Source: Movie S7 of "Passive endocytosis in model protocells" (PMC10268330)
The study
The authors make cell-free giant vesicles from a single fatty acid (oleic acid/oleate), as models of primitive cells without proteins, and test how they respond when their volume and membrane area are changed.

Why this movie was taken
It is one of six live recordings (Movies S3-S8, sharing one caption) of vesicles given two stimuli together: concentrated salt buffer (Na-bicine), a hyperosmotic shock that draws water out, and oleate micelles, which supply extra membrane lipid. Green is HPTS, a water-soluble, poorly membrane-permeant dye loaded inside the vesicles at 1 mM. The membrane itself is not labelled, and the outside solution was diluted tenfold with dye-free buffer, so it looks dark. Vesicles settled on the chamber bottom; then 2 µl of 500 mM Na-bicine with 25 mM oleate micelles was pipetted into the 150 µl well. Epifluorescence, single panel, described as real time; no clock is printed, and the frame interval and exact moment of addition are not given. Scale bar 5 µm.

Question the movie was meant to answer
Do the vesicles change shape or internal appearance after the combined stimulus, and if so, how and how fast?

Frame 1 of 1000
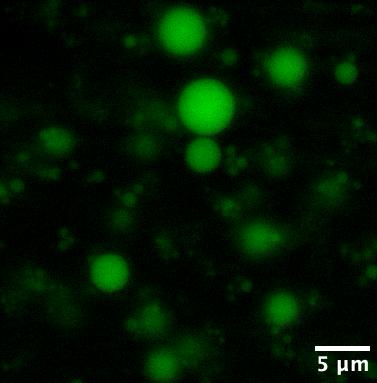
These protocells are giant vesicles: a flexible oleic acid/oleate bilayer enclosing buffer, with no proteins, skeleton or pumps. In work on similar membranes, single fatty acids move readily between bilayer and solution and flip between leaflets, so oleate arriving as micelles can enlarge the membrane. Water crosses quickly, whereas charged HPTS largely stays inside, so the dye reports the enclosed lumen while the bilayer itself is unseen.

The experiment attacks the ratio of area to volume. Concentrated Na-bicine should pull water out, while micelles add membrane. A sphere holds the most volume for its area, so both stimuli should leave surplus membrane that must bend inward, bud outward or form tubes.

At this point the vesicles look full and unperturbed. The in-focus ones, about 3 to 5 µm across, are round and evenly filled with HPTS, with no dye-free pocket that would betray an infolded membrane or internal compartment. The dark surroundings show that the lumens retain their dye. Larger vesicles probably shine brighter because light is collected through a thicker lumen, not because their dye is more concentrated. Tiny vesicles cluster among them, and blurred ones lie out of focus. Whether the stimulus has already been added cannot be told, but no response is visible.

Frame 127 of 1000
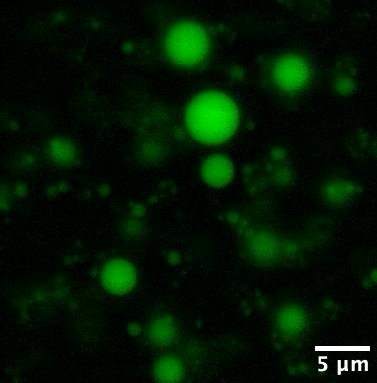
The larger protocells are losing water, yet they remain smooth, full spheres. The in-focus vesicles each end about 3 to 7% narrower, a volume loss of roughly 10 to 20%, as expected if concentrated bicine draws water through the bilayer. Their HPTS brightens as they shrink: in the largest vesicle the signal per unit depth rises about 14%, close to what a lumen 12% smaller should give, while the total dye signal stays the same within a few percent. The dye is therefore being concentrated rather than lost, which argues for water loss and against leakage or rupture. The vesicle edges keep the same sharpness, so a focus shift is unlikely to explain it.

Shrinkage alone should leave surplus area, and micelle uptake would add more. No bud or dye-free infolding shows where it goes. It could be stored in fluctuations or thin tubes that hold too little dye to see, or lipid could have left the bilayer.

The vesicles drift together, probably carried by fluid flow. The touching pair separates by about 0.7 µm, partly because both shrink, with no visible dye-filled neck, so they were most likely neighbours rather than a dividing vesicle.

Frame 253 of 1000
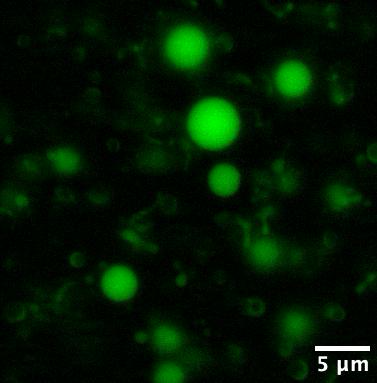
The smallest protocells now have too much membrane for their contents and are reshaping, while the large ones stay smooth spheres. Faintly filled threads appear first, by about frame 150, and thin rings follow by about frame 170. Vesicles around 1 µm across, round dots before, become elongated or bent, and increasingly many appear as rings or open cups, mostly about 1.5 to 2 µm wide. In these, HPTS forms a thin rim around a dim centre, probably because the membrane has folded inward around dye-free outside solution. A flattened, dimpled disc could look similar, and nothing yet shows a pocket sealing off.

The rings are broader than the earlier dots, but flattening alone can widen a deflated vesicle by up to about 40%, so their width does not by itself show that oleate micelles have added area. Small vesicles probably respond first because their high area-to-volume ratio lets them lose water sooner and take up proportionally more lipid.

The two largest vesicles keep shrinking while staying round. Each narrows by another 3 to 4%, bringing the largest to about 20% below its starting volume, and HPTS brightens further as the dye is concentrated. Their total dye signal barely changes, so water is leaving without bursting or obvious leakage.

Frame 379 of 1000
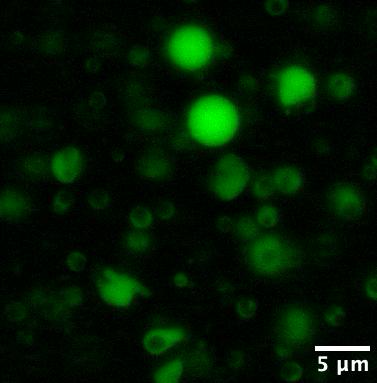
The medium-sized protocells now have too much membrane to stay spherical, and they pass through oval, armed and cup-like shapes. The 3 µm vesicle below the largest becomes oval soon after frame 270, sends out faint thin tubes and then thicker pointed arms, and finally settles into a broader, dimmer form with an uneven lumen. Its dimming probably reflects a thinner HPTS-filled layer, though some leakage cannot be excluded. Another near the lower edge becomes a ring with a tail. The upper-right and lower-left vesicles, slightly wider, lose their round outline only from about frame 340: the first becomes faceted with thin, faintly filled loops beside it, and the second sends out arms at the end.

Several small vesicles that were bent or branched have become round rings, which suggests that tubes and arms are transient steps toward cups, probably because a rounded cup bends the membrane less sharply. No closed inner compartment can yet be confirmed.

The two largest remain near-spherical, supporting a size-dependent delay in accumulating excess area relative to volume. The largest is still losing water: it is now about 10% narrower than at the start, a volume loss of roughly a quarter, with HPTS correspondingly brighter. Where the area freed by that shrinkage has gone cannot be seen.

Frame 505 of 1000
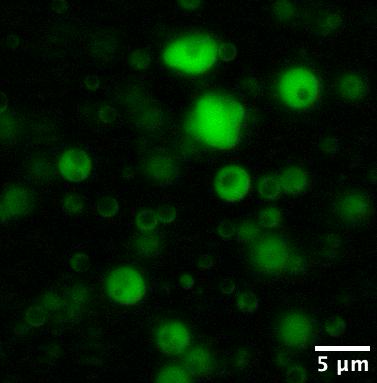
The medium-sized protocells are now folding their surplus membrane inward, regaining a round outline while holding dye-free pockets. The vesicle at upper right goes from faceted to star-shaped, then to a lopsided cup with a dark pocket near its edge. By the end it is a sphere about 3.7 µm wide, with HPTS surrounding a 1.3 µm pocket. Arms and cups thus look like stages of one path, probably favoured because an inner pocket stores area without sharp bends: this one could hold roughly 12% of the outer membrane's area. The lower-left vesicle likewise trades its arms for an oval and then a rounder outline with dim patches, and the vesicle at left shows two pockets, suggesting infolding at more than one site.

The pockets probably contain outside solution, but a narrow open neck and a sealed compartment would look alike here.

The vesicle below the largest brightens again as its pocket appears and recovers its total HPTS signal, arguing against leakage as the cause of its dimming.

The two largest deform last and in order of size: the smaller from about frame 450, becoming elongated with a dimple, and the largest from about frame 475, becoming angular and lobed. This strengthens the size-dependent delay. The largest had already stopped shrinking for about 80 frames, so added or released membrane, rather than further water loss, probably triggers its change.

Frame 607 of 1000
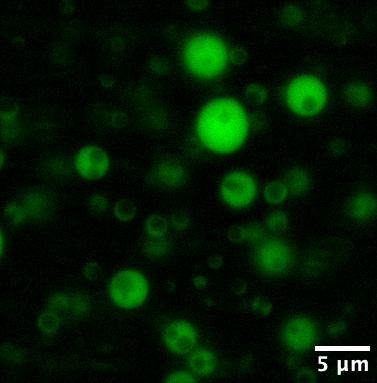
The two largest protocells now follow the path of the smaller ones: they pull their surplus membrane inward and become round again. The recovery is quick at first. The elongated vesicle's dimple shrinks as its outline shortens to a sphere about 4 µm wide, while the angular one loses its corners by about frame 545 as a small dark pocket appears, then stays slightly elongated. Both remain filled with HPTS, so the rounding does not involve bursting or obvious leakage.

A dimple probably deepens into a narrow-mouthed pocket, letting the outer membrane round up. In the largest vesicle the visible pocket, roughly 1 µm wide, would hold only about 5% of the outer area and 1% of the volume. Yet this vesicle is now about 7% wider than just before it deformed, a gain of roughly 20% in enclosed volume, and its HPTS signal per unit depth is about 10% lower. Dye-free solution has therefore probably entered, either as water returning through the bilayer or engulfed in pockets that are out of focus.

The upper-right vesicle keeps its pocket throughout, so this is a lasting structure, not a passing dent. The pocket below the largest vesicle becomes slit-like, suggesting its membrane is still slack. A vesicle near the lower edge now shows two pockets. Sealing remains unproven.

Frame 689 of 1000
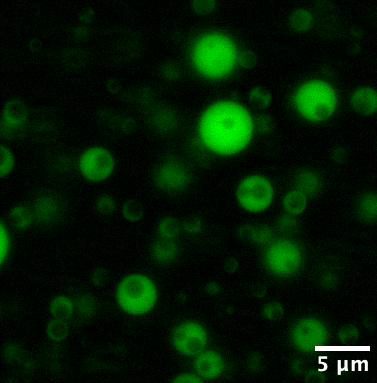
The protocells are now relaxing rather than reshaping: the inward-folded membrane is rounding into compact pockets while the outer membrane becomes more nearly spherical. The largest vesicle goes from slightly elongated to round, and its pocket sharpens into a disc about 1 µm wide. The lower-left vesicle replaces a vague dim patch with a clear round pocket midway through, though this may partly be a pocket turning into focus. In the vesicle below the largest, the slit partly rounds up but remains irregular at the end, so its membrane probably still has slack.

The upper-right vesicle's pocket slides from near the lower middle toward one side. Either the whole vesicle rotates, or the pocket moves in the fluid lumen, free or on a mobile neck; HPTS alone cannot say which. The left vesicle now clearly shows only one pocket, so its two may have merged or one has left focus.

The pockets persist without refilling with dye, and the lumens stay bright, so the membrane barrier appears to hold.

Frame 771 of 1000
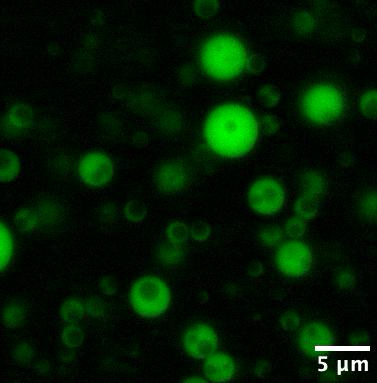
The protocells have largely settled: their outer membranes stay round and their sizes barely change, so water loss and area gain are probably no longer driving visible reshaping. The largest vesicle keeps its compact pocket, about 1 µm wide, and many small vesicles remain ring-like. HPTS stays bright inside, with dark surroundings, so the bilayers still hold.

The pockets do seem mobile. In the upper-right vesicle, the pocket slides toward the edge, blurs, then is no longer visible by the end. Unfolding should return its membrane to the surface and make the vesicle slack or misshapen, yet it becomes if anything rounder, and its outer edge has blurred too. The pocket therefore probably moved out of focus as the vesicle rose, sank or turned, though reopening cannot be ruled out. The left vesicle, which had shown one pocket, again shows two dim patches side by side, so its two pockets had more likely shifted in depth than merged. The lower-left vesicle's pocket keeps a width of about 1.5 µm, so it is not growing.

The vesicle below the largest still holds a rounded pocket and a second dim patch beside it, suggesting that separate infoldings can coexist without quickly merging. Whether any pocket is sealed remains unresolved.

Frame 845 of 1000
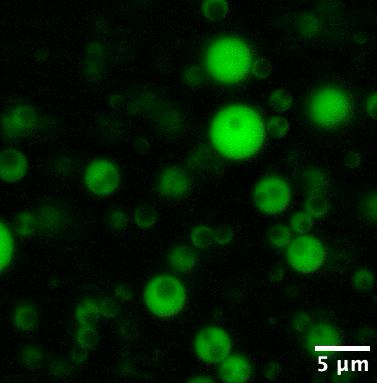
The protocells now hold a nearly steady folded state: surplus membrane stays stored inside while the outer bilayer remains round. The lower-left vesicle's pocket keeps its width, a little under half that of the vesicle, so it is not visibly growing. If both are spheres, it holds roughly a fifth of the outer membrane's area yet displaces less than a tenth of the enclosed volume, which shows how efficiently an inner pocket stores area.

The pockets still move, probably by diffusion or vesicle rotation. The largest vesicle's pocket shifts off-centre, and the vesicle below it keeps two dim patches that do not merge. The upper-right vesicle stays round without a visible pocket, but its blurred edge leaves a pocket outside focus possible.

Two small ring-like vesicles drift back into apparent contact, as they were around frame 505, yet their outlines remain separate, giving no sign of fusion or adhesion. They may lie at slightly different depths. HPTS remains inside the vesicles, so their bilayers still hold, but sealing of the pockets is unproven.

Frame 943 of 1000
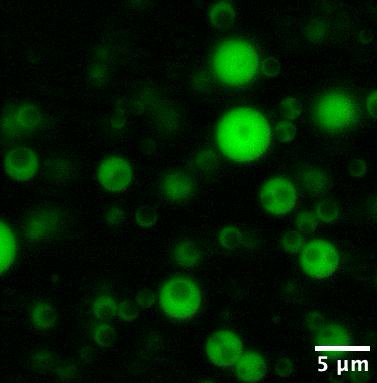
The protocells keep their surplus membrane folded inside, and the main change is probably in which pockets can be seen. In the vesicle near the lower right, a faint patch sharpens over the first half of the interval into a round pocket about 1.3 µm wide, then holds; a smaller dim patch lies near the opposite edge. This vesicle had already shown a pocket at another side around frames 690 to 730 before it faded, and the outer sphere stays about 3.5 µm wide without losing its roundness. An existing pocket has therefore most likely moved back into focus, although slow new infolding cannot be excluded.

Elsewhere, the lower-left pocket keeps its size, while the largest vesicle's pocket drifts toward the centre and becomes fainter, consistent with movement in a fluid lumen.

The small vesicles in apparent contact do not fuse: one blurs, probably drifting out of focus, while the other keeps its ring shape and size.

HPTS remains in the lumens and the pockets stay dim, so the bilayers still hold the dye; whether any pocket is sealed remains unknown.

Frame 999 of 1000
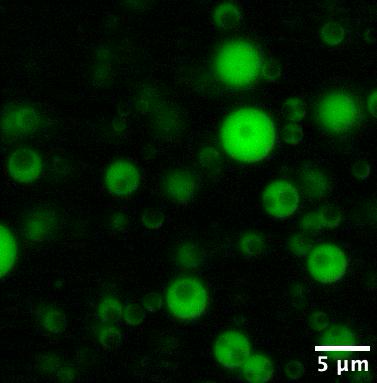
The protocells end the recording in a stable folded state, with round outer bilayers and surplus membrane still stored as internal pockets. The vesicle below the largest keeps two separate pockets, the larger about 1.2 µm wide, and they neither merge nor fill with dye. The small vesicles beside the largest show dim patches divided by a thin band of HPTS, suggesting that several infoldings can crowd one lumen with dye squeezed between them.

Most vesicles drift the same way, probably in residual flow. One small ring-like vesicle travels about 2 µm yet keeps its dim centre, so its folded form survives transport. In the lower-right vesicle the second dim patch is lost and the main pocket softens slightly while the outline stays round, more likely movement out of focus than unfolding.

The lumens retain HPTS throughout. Overall, the combined stimulus is followed first by water loss, seen as shrinkage with brightening of the dye, then by deformation and lasting infolding, in order of increasing vesicle size and without visible division. Whether pockets have sealed, and how much added lipid contributed, this movie alone cannot tell.

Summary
These protocells are fluid oleic acid/oleate bilayers enclosing HPTS, with no proteins, so their shape follows the balance between membrane area and enclosed volume. At frame 1 they are full, evenly filled spheres. They first lose water: the largest narrows steadily by about 10% up to frame 430, a volume loss of about 28%, while its HPTS signal per unit depth rises by nearly the 38% this predicts. The dye is concentrated, not lost. Micelles should also add area, and surplus membrane cannot fit on a sphere.

The smallest vesicles respond first, as threads from about frame 150, then rings and cups by 253. Larger ones lose their round shape in order of size: the 3 µm vesicle at about 280, two slightly wider ones at about 340, and the two largest at about 450 and 475. Each passes through oval, armed or lobed forms, then rounds up around dye-free pockets; the two largest are nearly round by 607. An inward pocket stores area without sharp bends, which probably explains this endpoint.

From 607 to 999 the pockets become compact, move and pass in and out of view, while the outer spheres persist. HPTS remains inside, with no visible bursting or division.

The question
Yes: both shape and internal appearance change. Full spheres (frame 1) pass through ovals, arms and cups (379), then become round vesicles holding dim, dye-excluding pockets (607, 845, 999). The movie answers the "how" clearly at the level of shape.

It answers "how fast" only partly. Each larger vesicle takes about 70 to 120 frames from first losing its round shape to being nearly round again. The moment of addition and the frame interval are unknown, so this cannot be converted to seconds. The same study's caption for Movie S1 reports about 1 s of delay and then about 2 s to become cup-shaped, under a different stimulus geometry.

The movie cannot prove that the pockets are sealed or contain outside solution. That caption describes pinching off of inner vesicles, but no such step is resolved here. Water loss is seen directly, but without single-stimulus controls the part played by micelles cannot be separated.

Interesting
1. Some medium vesicles end about as wide as at the start, or wider, despite also holding pockets. The lower-left one is about 10% wider at 999 than at 1, with a pocket holding about a fifth of its outer area. Flattening cannot easily explain a sphere-to-sphere gain, so this suggests real membrane growth. Confidence is low to moderate because this vesicle was less sharply focused early on. Confocal stacks with a membrane dye, with and without micelles, would test it.

2. The largest vesicle narrows by about 10% (frames 1 to 430), then becomes about 7% wider again as it infolds (607), while its dye signal per unit depth falls. A salt plume may have passed: fully mixed, the added drop raises Na-bicine by only about 7 mM, so water could return. Alternatively, hidden pockets have engulfed dye-free solution. The change is well supported because edge sharpness stays constant; its cause is not. Uniform perfusion with an impermeant tracer of another colour in the added solution would distinguish these.

3. Two pockets share the vesicle below the largest (845, 999), the left vesicle (505, 865) and one near the lower edge (607 to 999) without merging for good. They could be separate inner compartments or infoldings on narrow necks. Their coexistence is fairly certain, but their sealing is not. Adding a second impermeant dye outside after folding, then imaging in three dimensions, would show which pockets remain open.

